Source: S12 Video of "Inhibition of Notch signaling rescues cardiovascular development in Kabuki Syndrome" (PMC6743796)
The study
The authors make zebrafish mutants in kmt2d, the gene most often mutated in human Kabuki Syndrome, and study heart and blood vessel development in them, including after treatment with DAPT, a drug that blocks Notch signalling.

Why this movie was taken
It is the solvent control mutant in a set of four (wild type or mutant, DMSO or DAPT). The embryo is a kmt2d zy59 homozygote carrying tg(kdrl:GFP), which labels endothelial cells; it was given DMSO from 1 to 2 dpf, washed, and filmed live from 3 dpf. It is anaesthetised in agarose, seen from the side with the head to the left, in the region where the aortic arches develop. Frames are confocal maximum projections in inverted grayscale, so GFP signal is dark. Single panel, no clock. Images were taken every 20 min over a stated 10 h; the file has 20 frames, so the exact time span is unsure. Scale bar 50 µm.

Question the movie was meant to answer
How do the labelled vessels and their cells look and behave over this period in a mutant that received no drug?

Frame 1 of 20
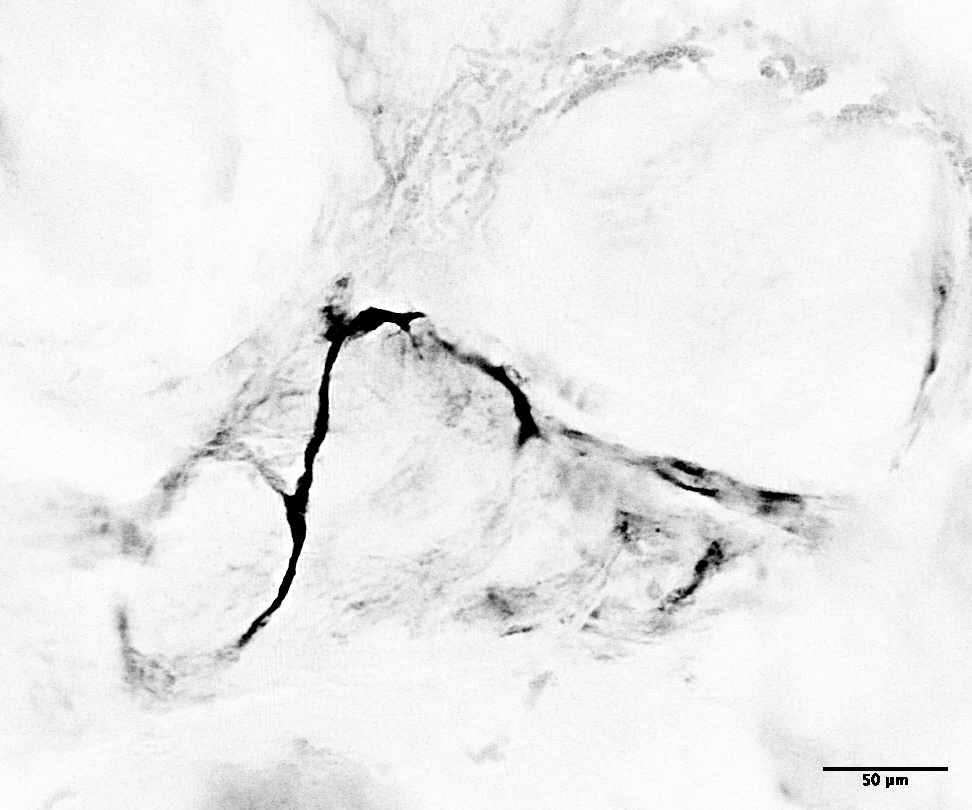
Endothelial cells, reported by kdrl:GFP, form the vessels of the pharyngeal region, where the aortic arches normally carry blood from the heart to the dorsal aortae and head. In other zebrafish vessels, sprouts are led by tip cells that extend filopodia, while Dll4–Notch signalling holds neighbouring cells back as stalk cells; sprouts then fuse and open a lumen. Kmt2d is a histone H3K4 methyltransferase that helps activate enhancers (PMC3869375), so its loss could alter the expression of genes controlling these choices. This embryo lacks Kmt2d function and received only solvent, giving the mutant baseline against which Notch blockade by DAPT can be judged.

At the start, the endothelium already forms a slender strand, about 3–4 µm across for most of its length, running dorsoventrally and joining a thicker dorsal segment that continues caudally. The strand swells to about 9 µm where a faint side branch meets it, perhaps at a cell body. It looks solid, though saturated GFP could hide a narrow lumen; farther caudally, paired walls around a pale centre suggest an open one. Fine projections beneath the dorsal segment and a blunt end on the next segment may mark motile endothelium, but one frame cannot show whether they are growing, retracting or stable. Nor can it show which features are due to the mutation.

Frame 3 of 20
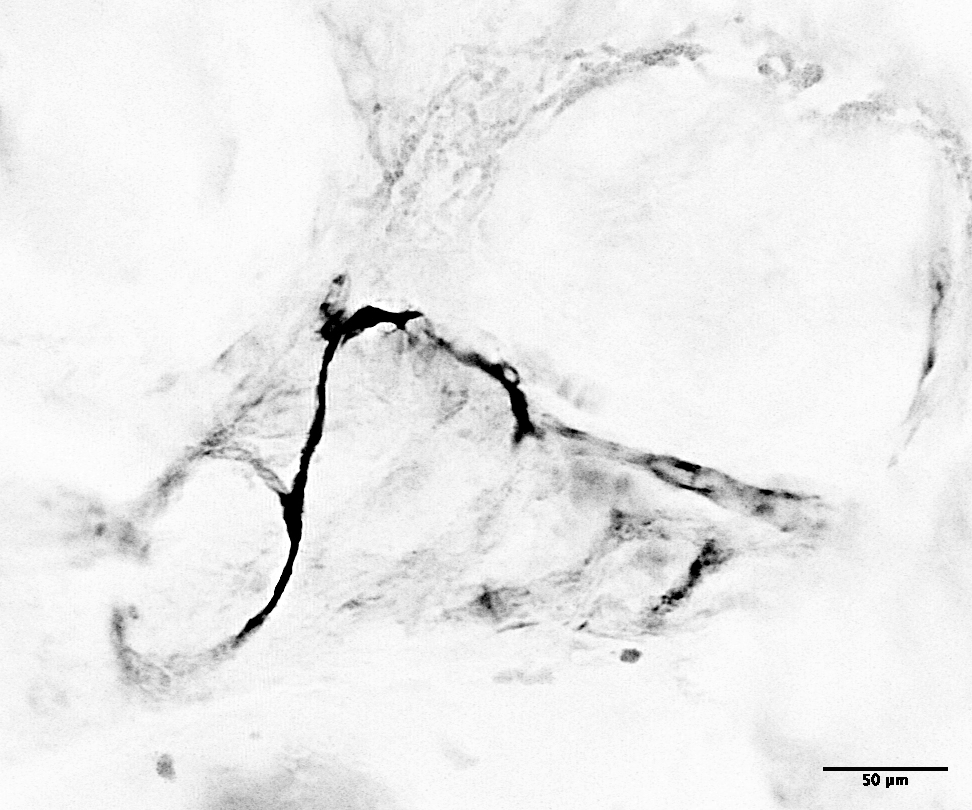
The endothelium is holding its connections while remodelling its edges: over roughly 40 minutes the dorsoventral strand keeps its course, thickness and side branch, shifting only slightly. Active edges are clearest at the caudal tip of the dorsal segment, which forks briefly and then simplifies again, while the fine processes beneath it change length and position. That turnover supports the earlier guess that they are motile, probably actin-driven filopodia, but the tip makes no net advance, and the weakly labelled stretch between it and the next segment persists.

On that next segment, a faint loop sharpens into a complete ring about 8 µm across. It could be a small lumen or vacuole, or processes that have closed around a gap; a small focal shift could also have sharpened it. The segment's blunt ventral end stays in place and keeps short spikes. The isolated rounded body that appears ventrally shows no link to these vessels, so its identity is uncertain.

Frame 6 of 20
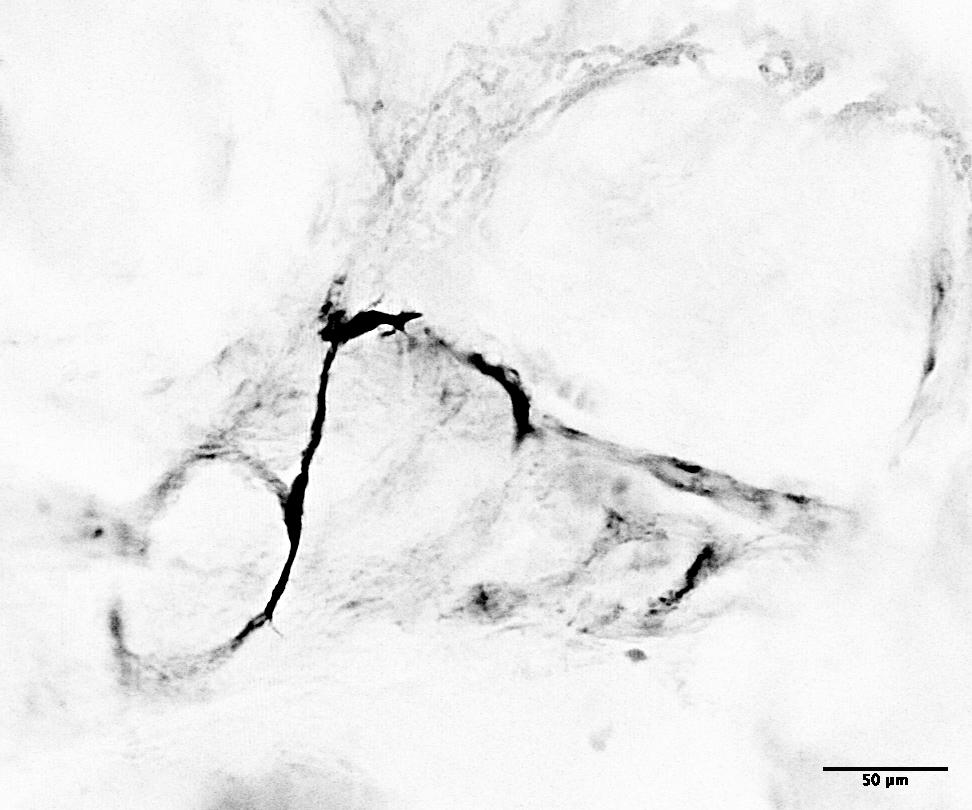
Over this nominal hour, the endothelial cells keep changing shape locally without extending the vessel. On the caudal segment, the adjoining endothelium becomes broader and more strongly labelled, while the small ring keeps its outline and weak signal fills part of its centre. Its opening, about 6 by 4 µm at first, shrinks only modestly. Membrane or cytoplasm may be spreading across a luminal pocket, vacuole or looped process, but signal from another focal depth could look the same.

The strand's ventral stretch bends abruptly between the last two frames, its local bend increasing from about 17° to 33°, and a fine spike projects from the bend in the same frame. The cell there is probably pulling on the strand while sending out a filopodium, though tissue movement could also bend it. A shorter, faint process on the strand's opposite side has come and gone just before. Immediately ventral to the bend, the endothelium splits into two thin threads around a narrow pale gap, which may be two cell processes or an early slit between cells. The dorsal segment sends out short processes from its dorsal edge and reshapes those beneath, but its caudal tip gains no ground and the weakly labelled gap remains. The mutant endothelium is thus still motile, and this activity has yet to produce a clear new connection.

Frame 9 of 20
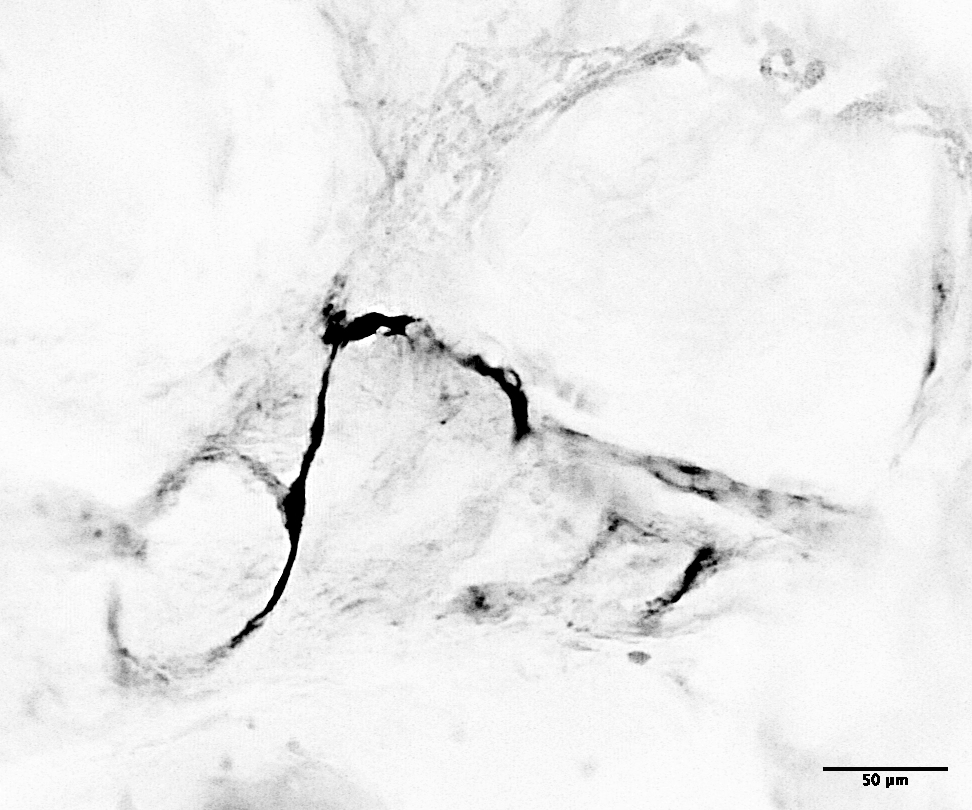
The endothelium is testing its surroundings and then withdrawing, while the vessel's layout stays the same. The filopodium at the ventral kink first bends into a longer, curved process, then fades and is almost gone about 40 minutes later, as the strand's local bend relaxes from about 30° to under 20°. Because kink and filopodium disappear together, the filopodium was probably adhering and pulling the strand sideways there. It apparently found no lasting partner, so its actin core was probably dismantled and the tension released. The two threads just ventral to the kink also draw closer together, so their gap shows no sign of widening into a lumen.

The strand is thinning where it meets the dorsal segment. This neck, about 2 µm wide at the start of the interval, narrows to under 1 µm and loses label. Cell material is probably draining from the neck, or two overlapping cells are sliding apart there; neither borders nor tension can be seen.

The small ring on the caudal segment clears at its centre and remains an oval opening about 6–7 by 3 µm. It persists, though a lumen, vacuole and looped process remain possible. The dorsal segment withdraws its dorsal spike and blunts its caudal tip, and the process beneath it keeps arching around a small gap. Faint signal lies between this tip and the next segment, but no strongly labelled bridge has formed.

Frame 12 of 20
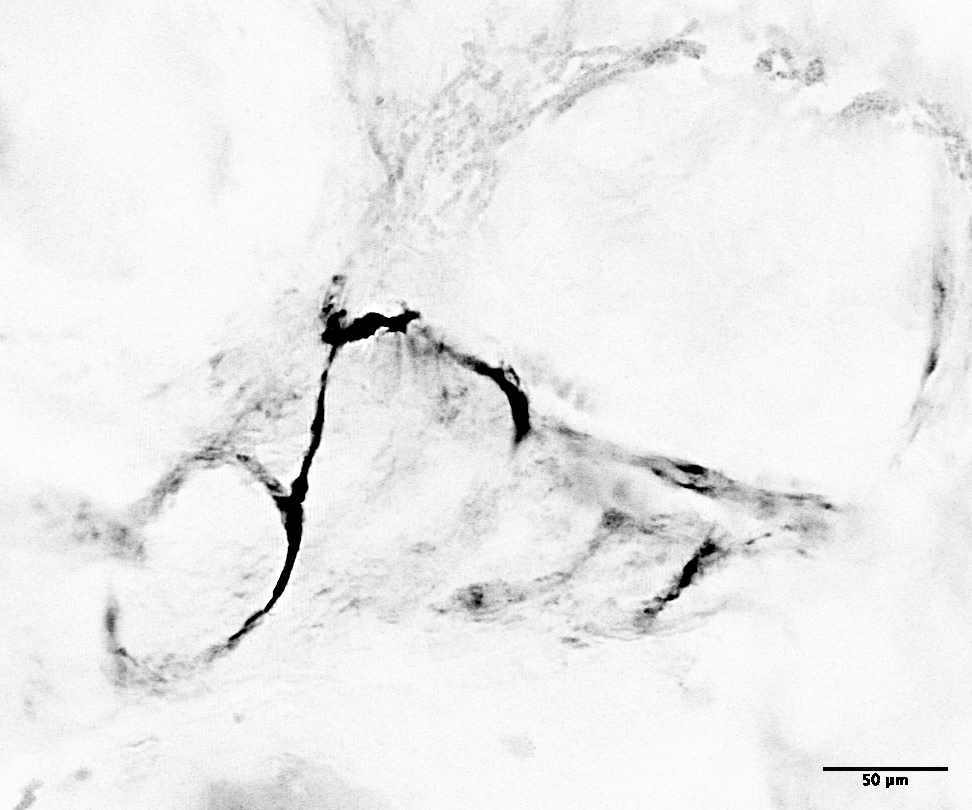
The endothelium is redistributing cell material along vessels that are already connected, without adding a branch. On the dorsoventral strand, the swelling at the side-branch junction first broadens, then by the end is pinched by a sharp notch at the junction. A small knob lies just dorsal to the notch, and a longer thickening extends ventrally, widening the strand there from about 3 to 5 µm. An endothelial cell body may have been stretched or slid along the strand. A division is also plausible: in other zebrafish sprouts, stalk cells without a lumen round up and furrow across the vessel axis (PMC4610218). Without a nuclear marker, these cannot be told apart. The side branch stays attached and becomes better defined near the junction.

The strand's neck beneath the dorsal segment has become its weakest point. Its label almost disappears at a short waist, strengthens, then fades again by the end. A connection is therefore strained or being drawn out there, and pruning is possible, but faint signal still spans the waist, so a break is not established.

The caudal segment loses its knobbly outline as its rostral part thins into a smoother taper. That taper meets the faint signal leading toward the dorsal segment, suggesting a thin existing link rather than a new fusion. Its ring keeps its oval outline while weak signal reappears in its centre.

The isolated ventral body disappears abruptly, consistent with something loose rather than vessel wall.

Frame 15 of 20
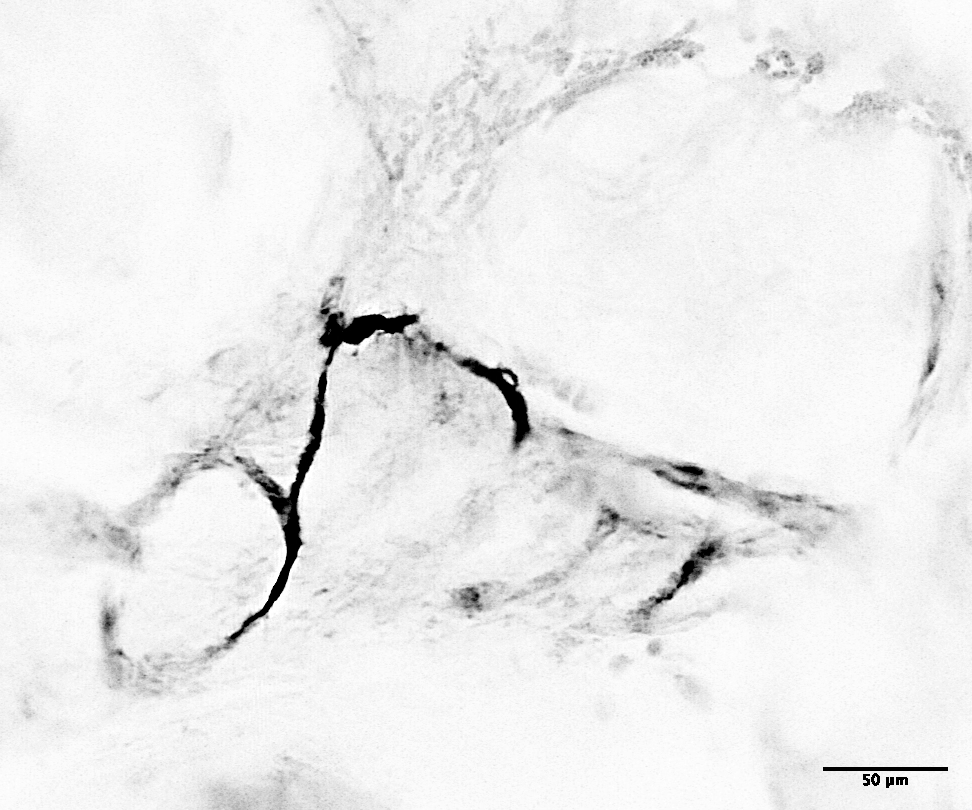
The endothelium is moving cell material away from the side-branch junction in both directions. The notch disappears, the ventral thickening widens to about 6 µm and holds its place, and the knob dorsal to the junction flattens as the stretch farther dorsal thickens from about 3 to 5 µm. This leaves two thicker stretches on either side of a slimmer junction region. Material is therefore probably spreading both ways, from one elongating cell or from two daughters respreading after a division; GFP alone cannot say which. The side branch becomes about 40% more strongly labelled near its junction, with a paler web in the angle, as if cytoplasm is also shifting into it; a small focal change could add to this. The branch is being kept, not pruned, but no open lumen is resolved.

The neck beneath the dorsal segment remains thin and patchy, at most about 1 µm at its narrowest, so that connection has neither clearly broken nor recovered.

On the caudal segment, the ring's centre clears within one frame and stays open as a narrow oval. The dorsal segment's forked tip simplifies to a single point, and a short process appears beneath its rostral end, then shrinks. In the link between the two segments, one bead rounds up and strengthens, but weak stretches remain beside it. Farther caudally, a thin beaded process between another strand and the vessel dorsal to it is distinct at first, then fades, so motility still brings no lasting new connection.

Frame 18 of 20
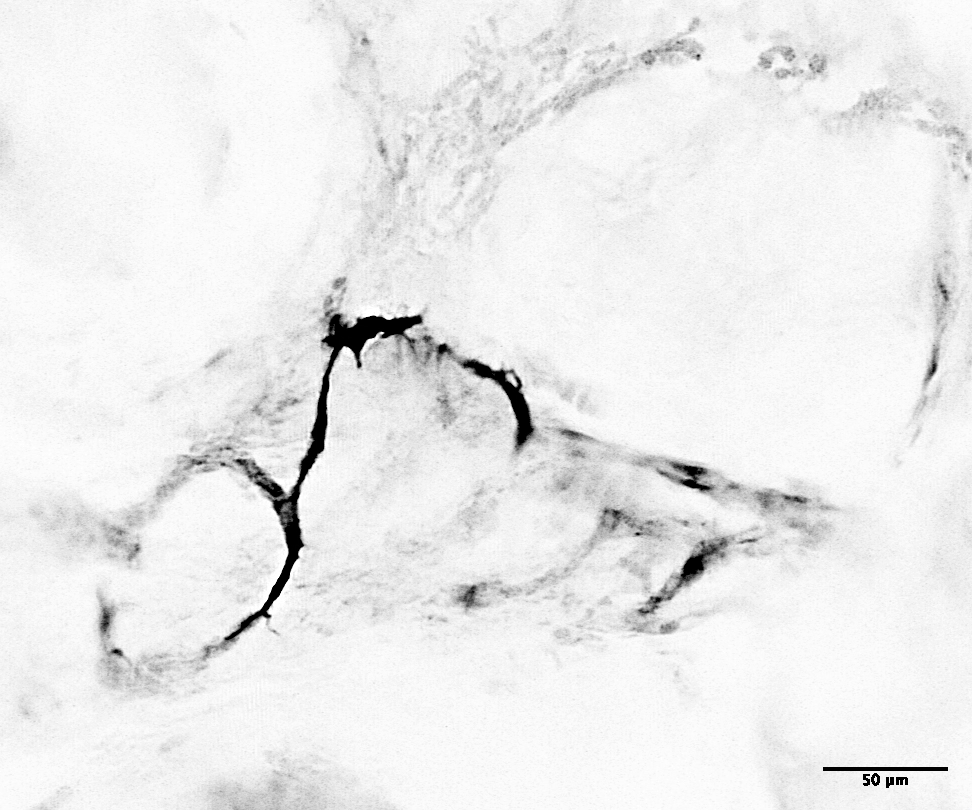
The endothelium is in a new round of probing, from two sites that were active before. Beneath the rostral end of the dorsal segment, the cell first pushes out a broad-based bump, then draws it into a spike about 8 µm long within one further frame, as expected if actin bundles assemble inside a spreading protrusion. On the strand's ventral stretch, a thin curled filopodium appears near the site of the earlier one, and one frame later the strand's local bend sharpens there, from about 25° to nearly 40°. That order supports the idea that an adhering filopodium pulls the strand, though tissue drift remains possible.

The strand's neck beneath the dorsal segment refills early in this interval, becoming a continuous stretch about 2 µm wide. The thinning was therefore reversible, and the connection was kept rather than pruned. The strand instead becomes slimmer just dorsal to the side-branch junction, as material continues to shift along it.

At that junction, the endothelium stays broad and a paler centre becomes clearer between stronger edges just below it. This may be an early lumen or simply a flattened, thinner cell; no flow is visible to decide. The caudal ring stays open and becomes slightly larger, while the link keeps its strong bead and weak neighbouring stretches, so this renewed motility still yields no new connection.

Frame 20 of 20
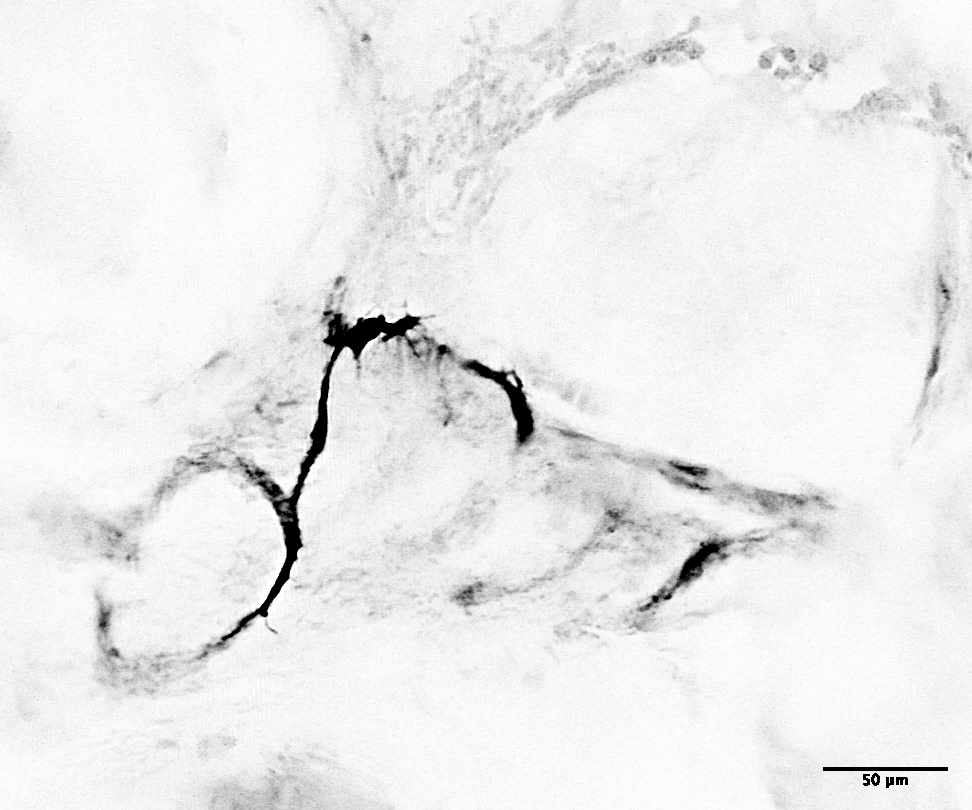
The endothelium ends the movie still probing and withdrawing within the same vessel layout. Beneath the rostral end of the dorsal segment, the broad spike shortens and thins to a fine remnant, so that protrusion is being pulled back. At the caudal end, the same segment becomes more ragged, with short spikes on its dorsal edge, a thin process beyond its tip and a better-defined branched process beneath. The cell is probably shifting its actin-driven protrusion toward the next segment. The link between them gains some signal around its bead, yet its palest stretches show no strengthening.

On the strand, the filopodium persists with a faint base and a stronger outer part, and the kink remains at about 36–38°, so this second contact has not yet been released. Its pull on the strand remains unproven. The side-branch junction keeps its paler, streaked centre, but no continuous lumen resolves, and the caudal ring stays open.

Over the whole recording, this solvent-treated mutant keeps motile endothelium and its main connections, including a neck that thinned almost to nothing and recovered, but shows no clear new fusion or sustained vessel extension. One embryo without a drug comparison cannot assign that to Kmt2d loss or Notch.

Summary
Endothelial cells build these vessels by extending actin-driven protrusions, keeping or withdrawing contacts and moving material along connected strands. In other zebrafish vessels, Notch limits tip-cell behaviour. Times assume 20 min per frame (about 6.3 h in total), although the stated span is 10 h.

At the start, the endothelium already forms a dorsoventral strand with a faint side branch, a dorsal segment and a caudal segment. During the first 100 min its edges keep changing, and by frame 6 the strand has a kink bearing a filopodium. By frame 9 (160 min) the filopodium has almost gone and the strand has smoothed. The strand's neck beneath the dorsal segment thins almost to nothing between frames 9 and 15 (160–280 min), then refills to about 2 µm by frame 16. At frame 12 (220 min) the swelling at the side-branch junction is notched, and by frame 15 material has spread both ways while the branch has become more strongly labelled. A filopodium returns at frame 16 and the kink sharpens at frame 17; the dorsal segment's spike, extended by frame 18 (340 min), is shrinking at frame 20 (380 min). The main layout persists; no clear new fusion or sustained extension appears.

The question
In this mutant without drug, the endothelium is motile but its vessel layout is largely stable. The main strand stays narrow and without a resolved continuous lumen, the dorsal segment keeps forming short processes, and its link to the caudal segment remains beaded with weak stretches. Frames 1 and 20 show the preserved layout; frames 6 and 16–20 show transient protrusions; frames 9–16 show thinning and recovery of the neck; frames 11–15 show redistribution at the junction.

The study's untreated 3 dpf movies give context. The mutant example (S6 Video) has a similarly thin strand, bright dorsal segment and blunt-ended caudal segment, whereas the wild-type example (S5 Video) has wide tubes with paired walls in a regular series. The layout here is thus not peculiar to this embryo, though one example of each genotype is a weak comparison.

The movie answers the descriptive question partly. Projected, saturated GFP hides cell borders, nuclei and narrow lumens, flow is not visible, and the time span is uncertain. It cannot show what Kmt2d loss, solvent or Notch contributes.

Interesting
1. The strand puts out a filopodium and kinks at nearly the same place twice (frames 6 and 16–20). The bend rises from about 17° to 33° in the first episode and from about 25° to 40° in the second, where the filopodium comes one frame before the sharper bend. A local adhesion or guidance site may draw the cell there. I am confident of the recurrence, less so of pulling. Imaging F-actin and cutting the filopodium by laser would test whether the kink relaxes.

2. The strand's neck nearly loses its label and then recovers (frames 9–16), while the junction swelling is notched and spreads both ways (frames 11–15). A shared cause is a guess: a dividing cell may round up and pull on its neighbours, or one cell may be redistributing its cytoplasm. Both changes are well supported, but division is not shown. A nuclear marker with a junction marker would decide.

3. The side branch becomes more strongly labelled near its junction, where a paler centre becomes clear late (frames 12–20), and the caudal segment's ring persists from frame 3 with little change in size, its centre filling with weak signal at times. Each could be an early luminal space; the first could also be a flattened cell, the second a vacuole or looped process. The labelling changes are fairly certain, though focus may contribute; lumen formation is a guess. Junction and apical-membrane markers, full z-stacks and a tracer in the blood would help decide.

